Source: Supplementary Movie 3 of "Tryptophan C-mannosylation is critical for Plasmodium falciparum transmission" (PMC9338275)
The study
The authors delete DPY19, an enzyme that adds mannose to tryptophans, in Plasmodium falciparum. They compare parental (NF54) and mutant parasites in several life stages, including the formation of gametes from gametocytes inside human red blood cells.

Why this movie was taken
It belongs to the live description of gamete formation in the parental line. Purified stage V NF54 gametocytes, not mutated, were put into activating ookinete medium and imaged at once at 23 °C by lattice light-sheet microscopy. After a title card, 3D renderings in a gridded box are shown: in the last frame, left, cyan, membranes (Di-4-ANEPPDHQ, parasite and red cell membranes); right, orange, tubulin (SPY650-tubulin, microtubules). The event concerns a male gametocyte (microgametocyte); other cells are in view. Methods give one volume per second; a clock is printed, reading about 24 min 41 s in the last frame. No scale bar is seen in the supplied frames.

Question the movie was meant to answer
After activation, how do the male gametocyte's shape, microtubules and surrounding membranes change, and what is the outcome by the end?

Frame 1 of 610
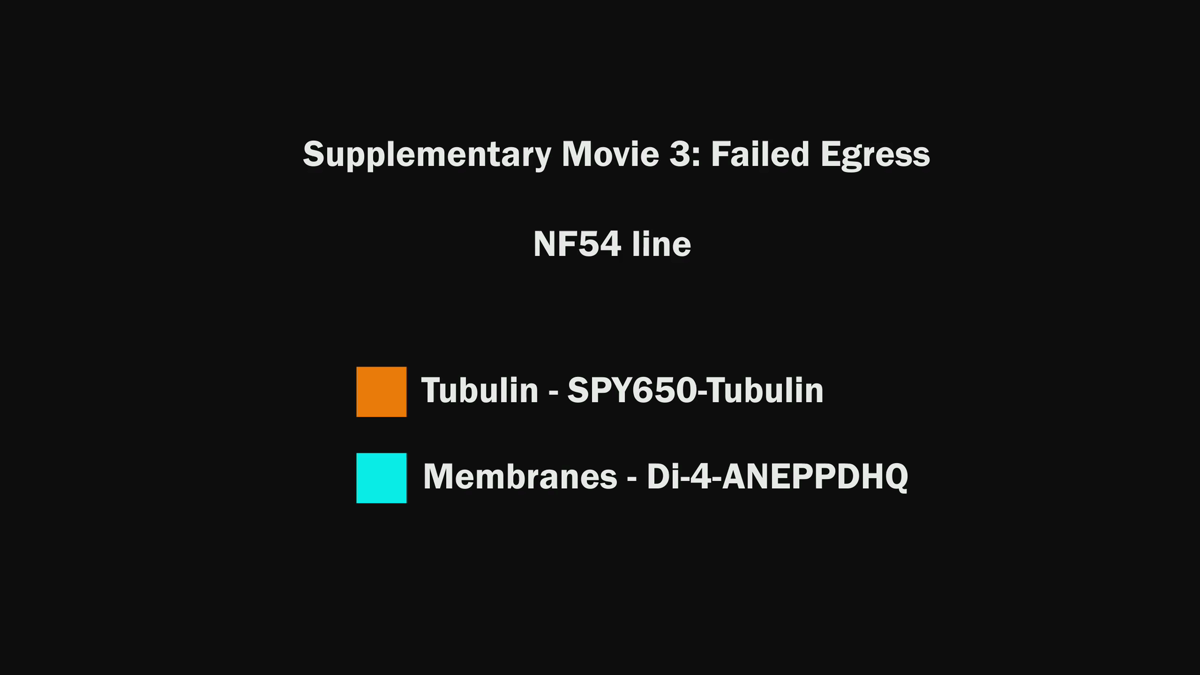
The system is a male *Plasmodium falciparum* gametocyte, a sexual-stage parasite lying in a parasitophorous vacuole inside a human red blood cell. From other work, gametocytes are stiffened into an elongated form by microtubules beneath their inner membrane complex, but by stage V this cage is already being taken apart and the tips have blunted (PMC8789139). A drop in temperature and factors such as xanthurenic acid, which mimic entry into the mosquito, trigger cGMP and calcium signalling. The male then rounds up, replicates its genome three times and builds eight axonemes in its cytoplasm, normally within about 15 to 20 minutes. Meanwhile, in *P. berghei*, the vacuole membrane breaks first and the red cell membrane afterwards (PMC5824807), so that motile male gametes can emerge by exflagellation.

SPY650-tubulin will report any remaining cortical microtubules and the new axonemes, and Di-4-ANEPPDHQ will report the parasite and host membranes. Together they can show whether the internal programme and the exit from the host stay coupled.

No cell is visible yet, so its starting state cannot be judged. The title card names the outcome, "Failed Egress", in the NF54 line. These parasites still have DPY19, so the failure cannot be blamed on loss of C-mannosylation. What remains to be seen is which step stalls: rounding, axoneme assembly, or membrane opening.

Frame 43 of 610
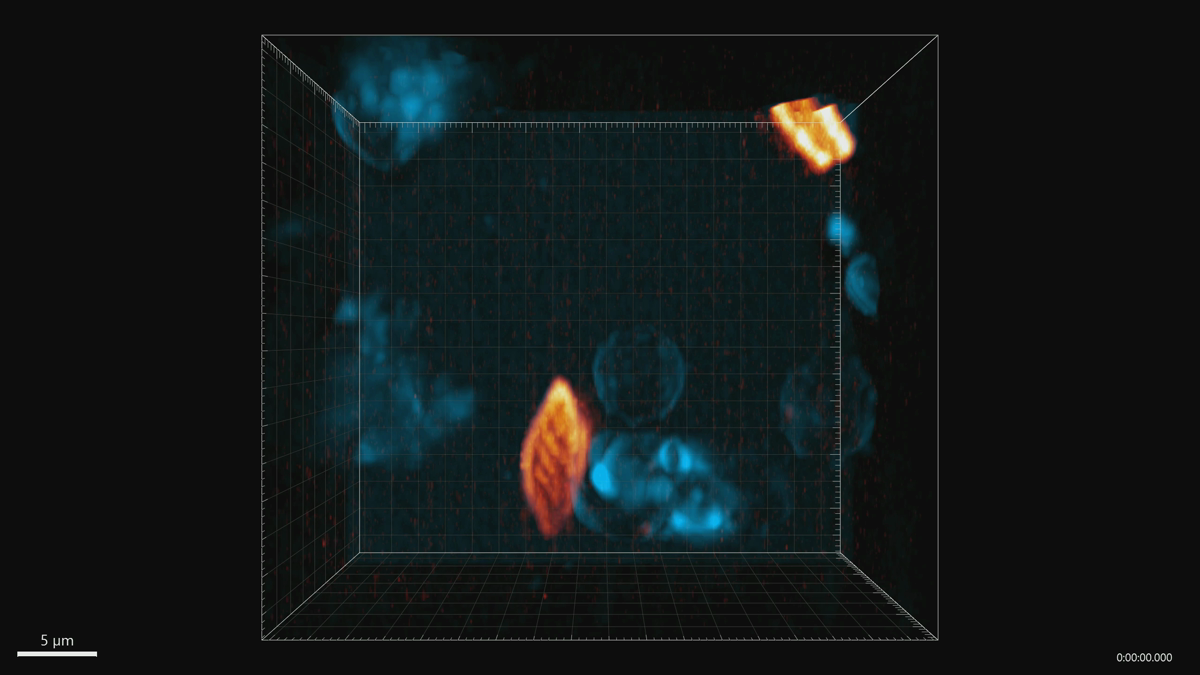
The gametocytes in view still have their resting, elongated form at clock zero, so rounding up has not begun. In one, SPY650-tubulin outlines a spindle about 10 µm long and 4 µm wide with both ends tapered. Streaks run obliquely along its body, as expected if bundled microtubules beneath the inner membrane complex are holding the cell elongated. A crescent seen from its convex side could look like this. No coiled axonemes can be made out, and nothing in this frame gives its sex; in companion movies of this study, however, the authors label such strongly tubulin-caged spindles macrogametocytes, so it may well be female.

The membrane-rich body against it is probably another gametocyte. It is also elongated, about 9–10 µm long, with several intensely stained bodies but almost no tubulin, much like the male followed in a companion movie before it rounds. The two gametocytes therefore seem to differ in how much cortical microtubule they still carry.

Di-4-ANEPPDHQ shows little membrane around the spindle, but that is not evidence of egress: its vacuole and red cell membranes may simply be too faint beside the tubulin signal. The thin-walled sphere next to it is probably a red cell or ghost. A second tubulin-rich gametocyte is cut off by the edge of the volume.

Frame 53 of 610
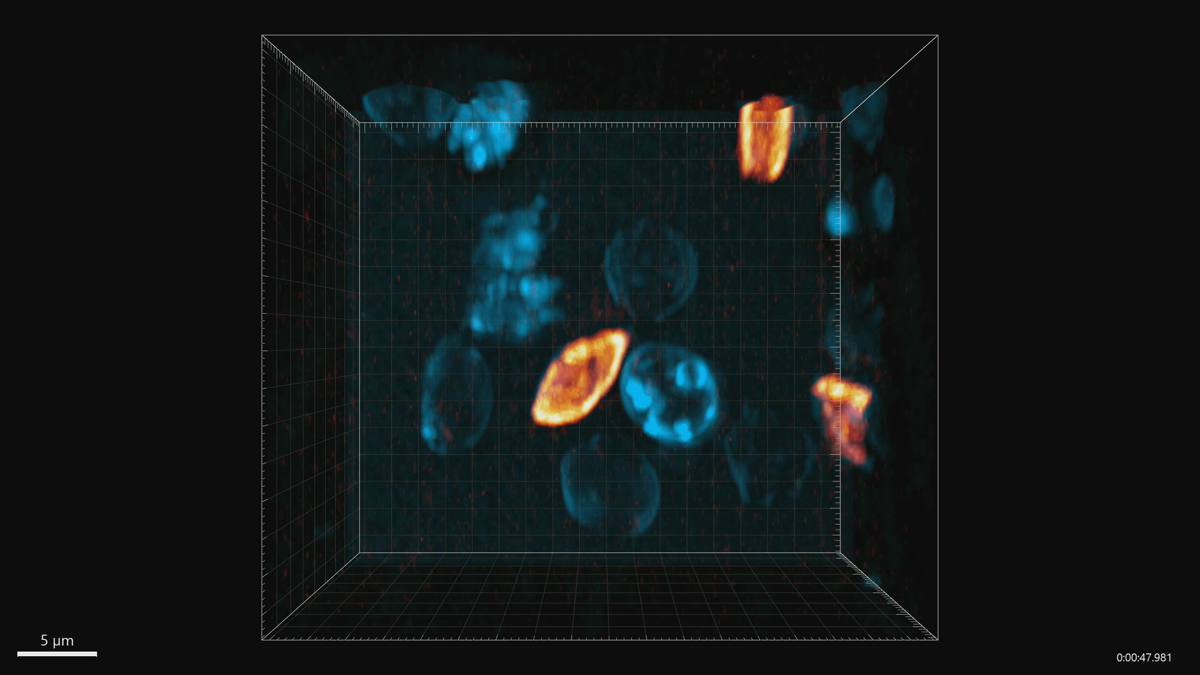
The membrane-rich gametocyte is probably rounding up, within the first minute of imaging. Di-4-ANEPPDHQ shows it as an elongated, wedge-ended cell 12 to 18 s in, an oval of about 8 by 5.3 µm at 30 s, and nearly round, 6.7 by 5.9 µm, by 48 s. One continuous outer membrane encloses several intensely stained bodies throughout, so the host envelope changes shape with the parasite and shows no break. A male in a companion movie of this study goes from spindle to sphere over the same first 48 s. Turning of the cell could add to the effect, so the round form needs to persist. It has no obvious tubulin cage, which would leave little to resist the change.

The tubulin-rich gametocyte has not started to round. Its outline becomes a ring about 12 s in, but it is a tapered spindle again by 42 to 48 s. True rounding would not be expected to reverse, so the rigid cell was most likely tumbling and seen end-on. That view is informative: SPY650-tubulin is strong at the rim and weaker in the core, as expected if most polymer lies in a cortical cage, with no resolvable axonemes. Host membranes around this spindle remain unresolved.

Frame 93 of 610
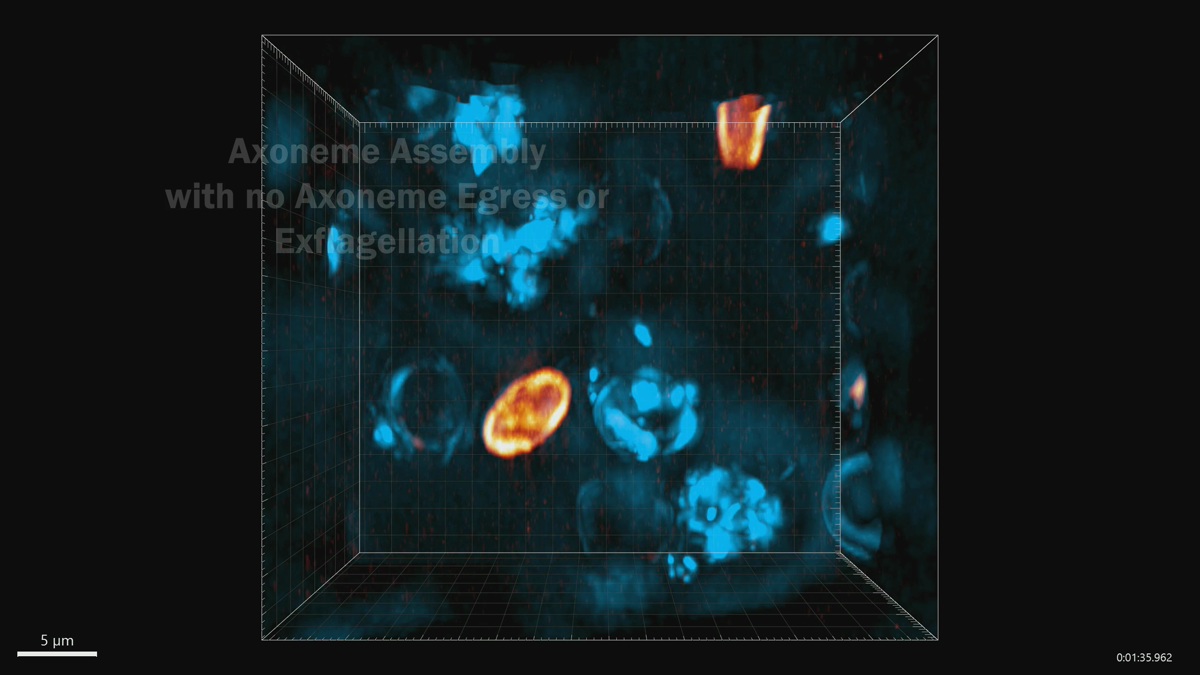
The authors outline the membrane-rich gametocyte, so this is the focal male, and it has stayed compact. Di-4-ANEPPDHQ shows it about 6.3 by 5.8 µm at 60 s; it bulges on one side at 90 s, where a ring-shaped body lies, and is close to round at 96 s. This persistence supports rounding rather than a passing end-on view. It contains only faint tubulin specks, with no resolvable axonemes, and its outer membrane shows no clear break.

The tubulin-rich gametocyte is probably starting to round up, later than the male. By about 90 s its pointed tips have blunted, and by 96 s it is a shorter, slightly broader oval. That would fit early loosening of the cortical cage after activation, although the strong SPY650-tubulin rim shows that the cage has not dismantled. It tumbled earlier, so a tilt could explain part of this; only persistence will settle it. The two cells separate by 96 s, so the outlined membrane is not the spindle's host cell.

Di-4-ANEPPDHQ brightens abruptly across all cells and the background between 90 and 96 s, which suggests dye or display contrast rather than membrane rupture. The caption announces axoneme assembly without egress, but neither can be judged yet.

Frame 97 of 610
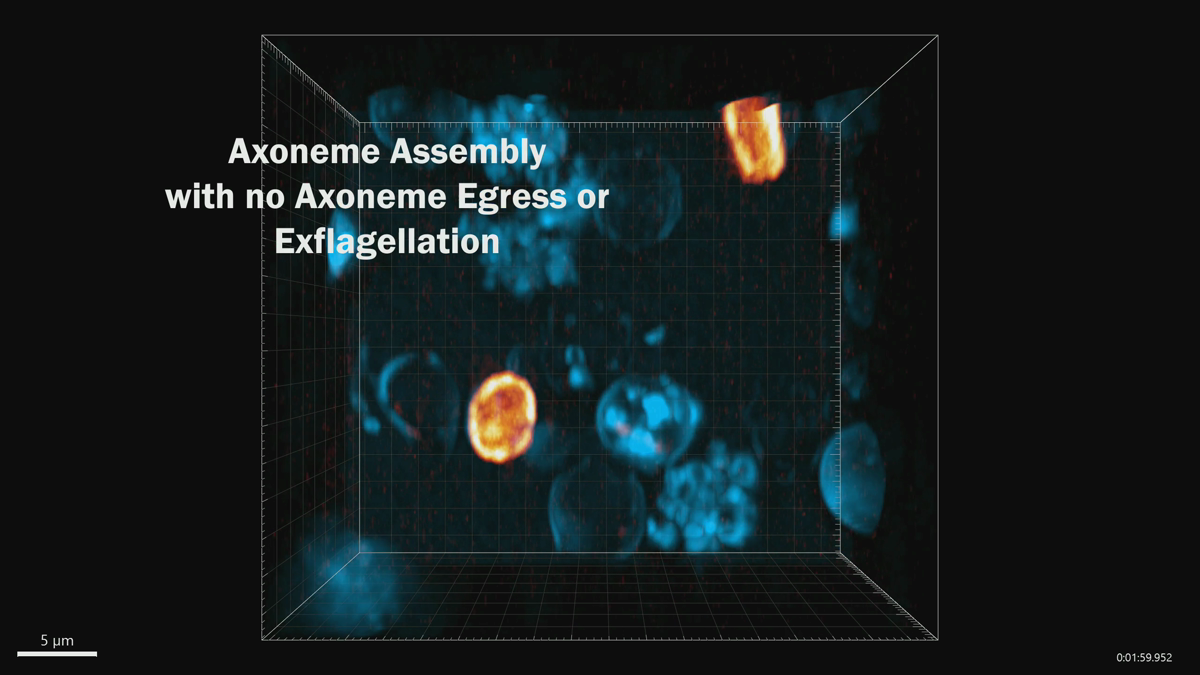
The tubulin-rich gametocyte is probably rounding up. Between 96 and 120 s it goes from a tilted oval of roughly 6.5 by 4 µm to a blunter one of about 6 by 4.5 µm. It shortens and widens step by step without reverting, unlike its earlier tumble, although slow tilting could still add to the effect. SPY650-tubulin stays strongest at the rim, so the cortical cage seems to be loosening or bending faster than its polymer is lost. The patchy, streaked interior shows no resolvable coiled axonemes, as expected this early. Rounding does not identify a male, because females also round up after activation.

The second tubulin-rich gametocyte, cut off by the volume edge, keeps straight sides, so the two may not be in step.

The membrane-rich neighbour now looks nearly spherical, so its bulge was probably an adjoining body or a matter of orientation. Di-4-ANEPPDHQ dims again across cells and background, which further argues against rupture. Host membranes around the rounding cell remain too faint to judge egress.

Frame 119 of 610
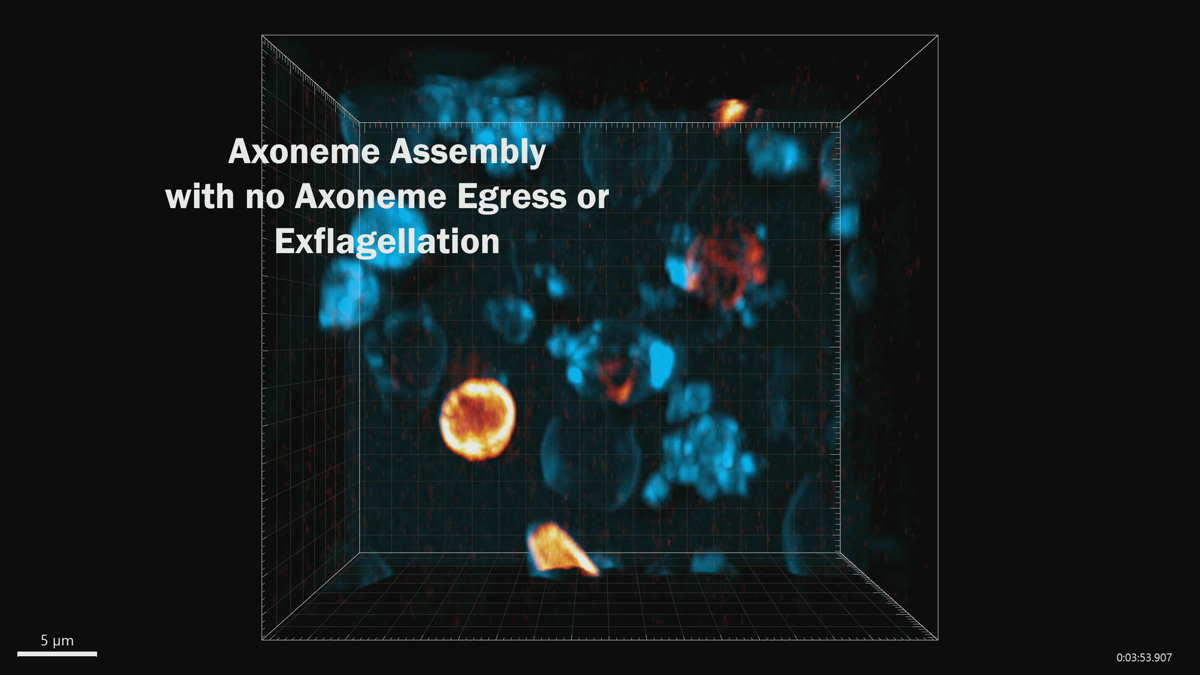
A second male loses its envelope while the outlined male keeps its own. The newcomer drifts in beside the outlined cell from about 3 min 12 s. At 3 min 24 s a thin Di-4-ANEPPDHQ envelope with one intensely stained cap still surrounds its diffuse SPY650-tubulin meshwork; by 3 min 36 s only separate fragments surround it, as its tubulin sharpens into strands. A continuous membrane turning into fragments this fast fits rupture and vesiculation, which in *P. berghei* affects both the vacuole and the red cell membranes (PMC5824807); which layer broke here cannot be told. Its tubulin strands, already forming, mark it as probably male.

In the outlined male, tubulin specks grow into a small crescent and then a V by 3 min 54 s, without recognisable axonemes. A thin envelope still encloses them, with intensely stained caps on opposite flanks.

The bright gametocyte has completed most of its rounding. It is still an oval at 2 min 18 s and a near-sphere of about 5.5 by 4.8 µm by 3 min 54 s. SPY650-tubulin still marks a continuous rim, so its cortical cage has probably bent or detached its stiffening links before losing much polymer. No coils are resolved, and in companion movies the authors label cells like this macrogametocytes, so it is probably female.

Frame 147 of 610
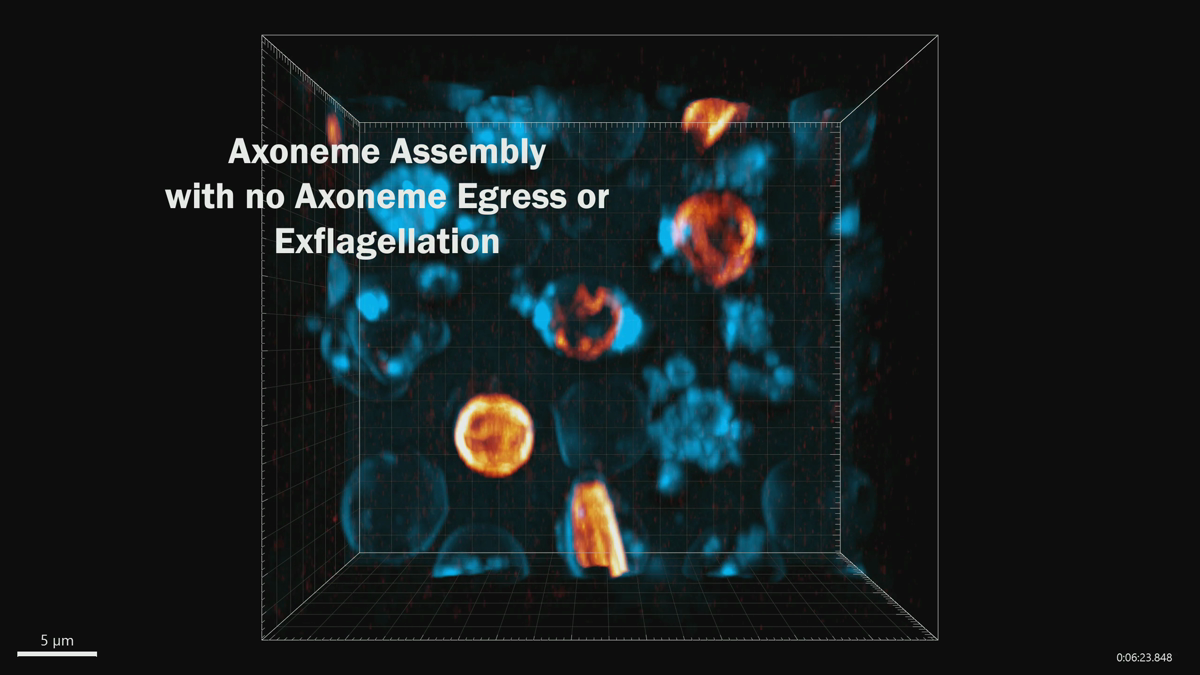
The outlined male is probably building axonemes. Its weak SPY650-tubulin patch becomes a closed loop by about 4 min 30 s, then brightens and widens from roughly 3 to 4.5 µm by 6 min 24 s, with thick spots and an inward fold. New microtubules wrapping around a replicating nucleus would look like this. Drift through the volume or dye uptake could contribute, and individual axonemes are not resolved.

A thin Di-4-ANEPPDHQ envelope still surrounds much of the loop, with two intensely stained caps beside it. The tubulin thus appears to remain enclosed, although small openings in the vacuole or host membrane cannot be excluded. The male that lost its envelope strengthens a similar but larger loop, more than 5 µm across, with membrane fragments still lying around it. Axoneme assembly therefore seems to proceed with or without an envelope.

The brightly labelled rounded cell stays spherical and keeps its rim, confirming rounding but showing no clear coils. The edge-cut gametocyte remains straight-sided, suggesting that activation is uneven.

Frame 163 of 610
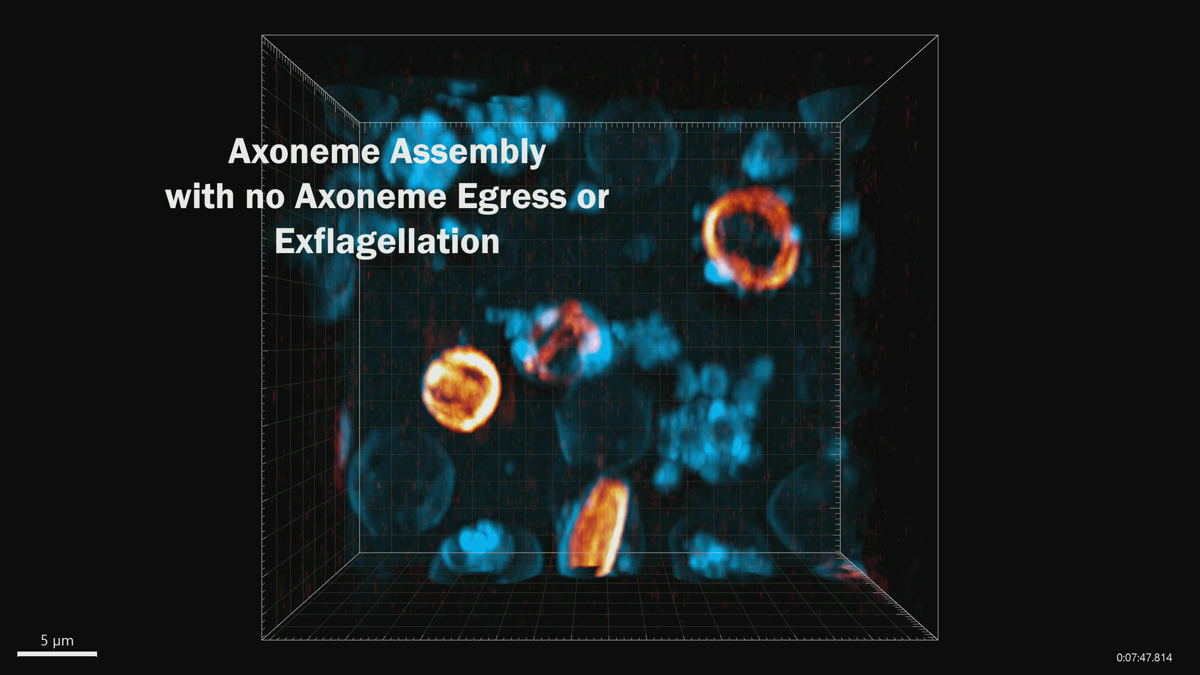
Two cells probably continue to assemble axonemes, while nothing has left its host. In the membrane-rich male, the SPY650-tubulin loop gives way between about 6 min 36 s and 6 min 54 s to oblique strands crossing the cell, which persist to 7 min 48 s. So abrupt a switch, with the Di-4-ANEPPDHQ caps changing position too, suggests that the cell turned rather than rebuilt its microtubules. The new view suggests curved bundles running through the cytoplasm, as expected of axonemes coiling around the nucleus, though single ones are not resolved.

The other looped cell now has a sharper tubulin ring, about 6 µm across, around a dark centre. Bundles growing around an enlarged nucleus would fit, but orientation may contribute.

The brightly labelled sphere keeps its size and rim; its shifting dark slits suggest rotation or gaps between bundles. The edge-cut gametocyte remains straight-sided. Tubulin in the outlined cell stays within its membrane outline and no flagellum projects, but this is still too early to call egress failed.

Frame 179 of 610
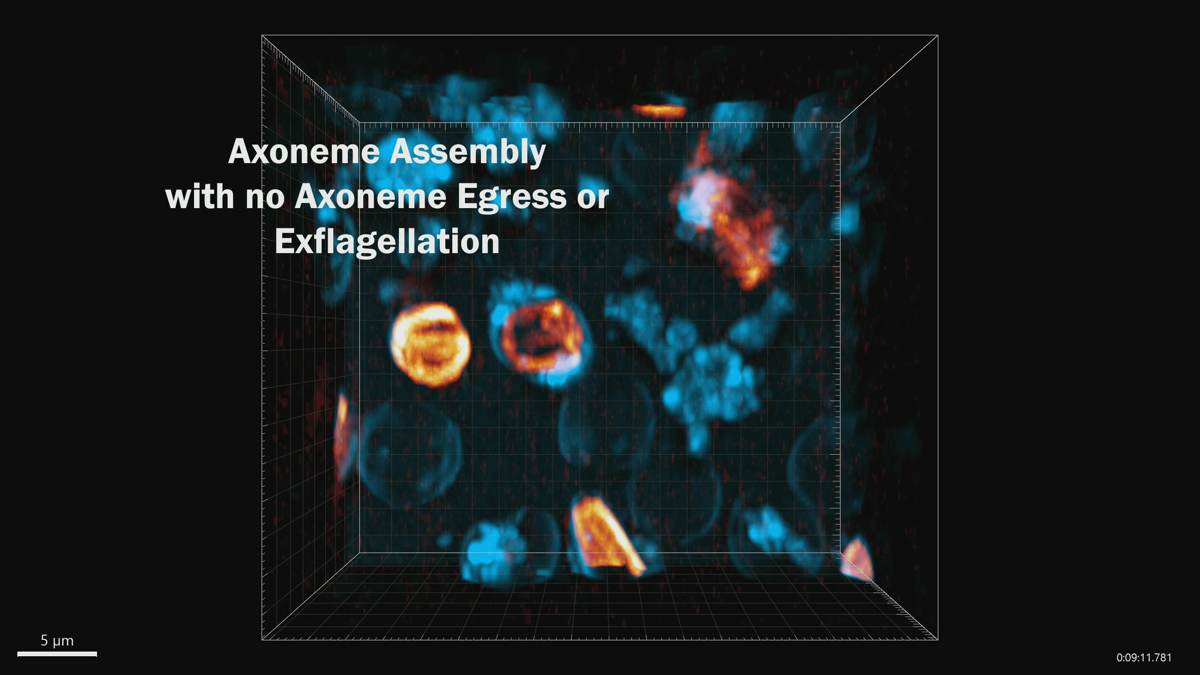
The other looped cell, not the outlined one, has probably activated its axonemes. Its SPY650-tubulin ring keeps its dark centre and enlarges slightly, becoming a taller oval by 9 min. Within the next 12 s the ring gives way to a ragged, smeared band about 10 µm long. Slow assembly would not do this, but axonemes starting to beat and uncoil would, their motion blurring each volume. A flat coil turned edge-on could also make a band, though not so easily one this diffuse and longer than the ring. No separate flagellum is resolved, so exflagellation is unproven.

The outlined male shows no such change. Its oblique strands return to a loop around a dark centre by 9 min 12 s, supporting rotation of one coiled bundle system. A Di-4-ANEPPDHQ envelope now stands clear of much of the loop, so its axonemes probably remain inside a host or vacuole membrane.

The brightly labelled sphere stays round, and the edge-cut gametocyte stays straight-sided while tilting.

